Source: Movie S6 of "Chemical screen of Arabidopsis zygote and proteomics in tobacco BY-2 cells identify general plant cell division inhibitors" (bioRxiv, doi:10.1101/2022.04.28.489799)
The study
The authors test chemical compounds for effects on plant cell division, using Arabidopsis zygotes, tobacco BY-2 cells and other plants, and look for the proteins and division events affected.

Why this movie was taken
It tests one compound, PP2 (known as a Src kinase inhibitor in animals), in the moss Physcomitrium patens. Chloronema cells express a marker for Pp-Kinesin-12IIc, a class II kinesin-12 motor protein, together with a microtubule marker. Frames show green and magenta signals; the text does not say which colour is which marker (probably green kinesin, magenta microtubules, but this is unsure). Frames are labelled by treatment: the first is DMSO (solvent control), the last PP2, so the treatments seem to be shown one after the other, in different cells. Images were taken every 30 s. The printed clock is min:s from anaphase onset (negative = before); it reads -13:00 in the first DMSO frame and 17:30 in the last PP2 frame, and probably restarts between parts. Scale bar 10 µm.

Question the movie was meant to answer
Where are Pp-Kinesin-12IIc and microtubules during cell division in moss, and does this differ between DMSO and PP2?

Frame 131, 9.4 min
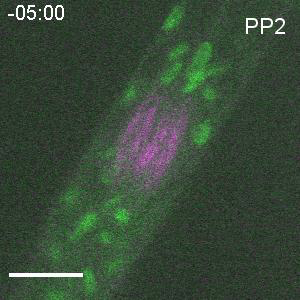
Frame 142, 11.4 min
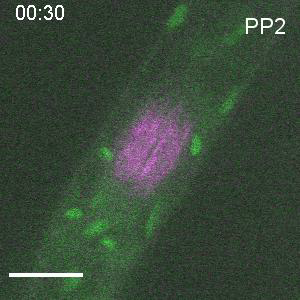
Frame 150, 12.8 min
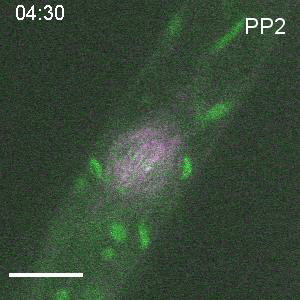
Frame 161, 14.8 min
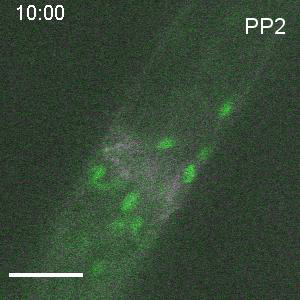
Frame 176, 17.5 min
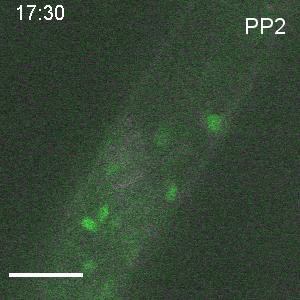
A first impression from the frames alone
Under PP2 the kinesin binds microtubules on time but is never focused at a midzone. Frames show that motor signal on the array rises from about 01:30-02:00 and reaches a plateau by 04:30. It lies in streaks as long as the microtubule bundles (about 6.5-9 µm), whereas the control forms a row about 1.2 µm thick. Other work shows that a crosslinker holds related kinesin-12s at overlaps. Inference: lattice binding and midzone capture are separable steps, and PP2 affects capture or the antiparallel arrangement that capture needs. One cell per treatment.

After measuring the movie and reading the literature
Drugged moss motor binds microtubules but never focuses
In the one moss cell filmed with the kinase inhibitor PP2, a division motor loads onto the microtubules soon after chromosome separation, at about the time it does in the one untreated cell, but it stays spread along the whole bundles instead of gathering into the thin central line where the new wall should form.

Two limits come first. The movie has one PP2 cell and one DMSO cell, and no marker for microtubule overlaps. Cause is therefore untested, and nothing below is a rate.

Plant cytokinesis needs class II kinesin-12 at the phragmoplast midzone, where opposite microtubules overlap. The paper says PP2 removes moss Pp-Kinesin-12IIc from that place. The question is where the motor goes.

The pixels support the first reader. In the PP2 cell, motor on the array is low through metaphase, rises from about 01:30 and levels off near 04:30. Control half-rise is at 03:00-03:30, PP2 half-rise at 02:00-02:30, so loading is not visibly delayed. The shape differs. The control forms a line within about a minute; PP2 motor stays 6-11 µm long, like the bundles. A peak-to-median test finds a line in 12 of 12 control frames and 0 of 20 PP2 frames. Artificial lines show that the test would catch about 20% of the bound motor, but not reliably 10%, so a faint line remains possible.

The signal is on bundles: fine-scale correlation with tubulin rises to 0.60-0.80 and vanishes on sideways shifts. It was already 0.3-0.5 before anaphase, which sets a floor of crosstalk or basal binding. Bleed-through cannot make the rise, since tubulin signal falls meanwhile.

The control passes through a short spread-out stage at 02:00-02:30. PP2 resembles that stage but carries more motor per tubulin (0.61 against 0.26), and the control is slightly peaked by then. 'Arrest in a normal intermediate' is therefore an analogy.

The interpretation is partly supported. Loading and focusing come apart in this cell. Why is open: the array shortens and disorganises over the same minutes, so a missing midzone is at least as likely as a changed motor.

Tobacco movies S4 and S5 also lack the line. They do not clearly show loading, but contrast is low and some measures rise late. I do not claim a species difference.

Fig. 4B prints the white array without comment; Fig. S7C shows a compact microtubule mass between separated moss nuclei under PP2, without motor. The journal version is nearest: phospho-blocked PAKRP1 coats cortical microtubules, yet the phosphomimic did not rescue. Separate arrival and retention of kinesin-12, the latter through MAP65-3, is known in Arabidopsis. What is new is the measured, timed case in one moss cell, so I rate it a new case of a known kind. Deciding tests: many PP2 cells with a MAP65 marker and z-stacks, and PP2 added after the line has formed.

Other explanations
1. Bleed-through: cannot make the rise (green up, red down); may explain the pre-anaphase correlation. About 3%.
2. Tilted or end-on view hiding a line: bundles lie in plane (coherence 0.31-0.52) in frames 145-155, where a midzone would be edge-on; not excluded from 156 on. No z-stack in the movie. About 8%.
3. Cytoplasmic filling of the spindle region: signal exceeds cytoplasm and follows single bundles. About 3%.
4. Line present but too faint: excluded at 20% or more of array motor, not at 10% or less.
5. Too little motor to focus: PP2 reaches about half the control total, but control frame 38 is already focused at a similar sum (2,727 vs about 2,430). Unlikely, subject to display scaling.
6. Secondary failure because no antiparallel midzone exists: open, and the leading cause (about 50%).
7. Plastid autofluorescence: bright bodies masked; they do not follow bundles.

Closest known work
Nearest, PMC9971157 (journal version; opened in parts). Same: PP2 removes the midzone line in moss; phospho-blocked PAKRP1(Ala) coats microtubules. Differs: does not say that moss motor loads on the array under PP2, no timing or profile; Ala is overexpression on tobacco cortical microtubules.
PMC6747500 (opened in parts): midzone association of PAKRP1 lost in a MAP65-3 mutant; POK2 reaches the midzone by motility and is probably confined by MAP65-3. Same split between arrival and retention; no PP2; asks whether it holds in basal land plants.
PMC11074315 (opened in parts): Aurora mutants give diffuse MAP65-3 and similar Kinesin-12A dynamics.
PMC13323771 (opened in parts): suggests PP2 may inhibit TIO kinase; no moss PP2 data; cites Yamada 2025 on moss class II Kinesin-12 vesicle transport (not opened).
PMC3875731 and PMC6123666: not in the open collection, not read.
LEFT AS NEW: measured, timed lattice loading without focusing in one PP2 moss cell.

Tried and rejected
Tested bleed-through, cytoplasmic filling and tilt, hidden lines in later PP2 frames (none seen) and faint lines by injection.
Species difference, only weakly supported. PAKRP1 under PP2: array green barely changes (5.7 to 6.4 units), but green/red moves from -0.03 to 0.04-0.05 and green-red correlation from about -0.1 to 0.6-0.7 after 7 min, mainly as nearby cytoplasm falls; late weak binding is possible. PAKRP1L under PP2: green/red 0.14 before, 0.10 at 3-6 min, then 0.13-0.20 at 7.5-15 min, with array green 17.0 to 19.1 then 16.4. Controls: PAKRP1 0.08 to 0.16; PAKRP1L 0.08 to 0.20. I therefore dropped the claim that moss and tobacco fail at different steps as a finding.

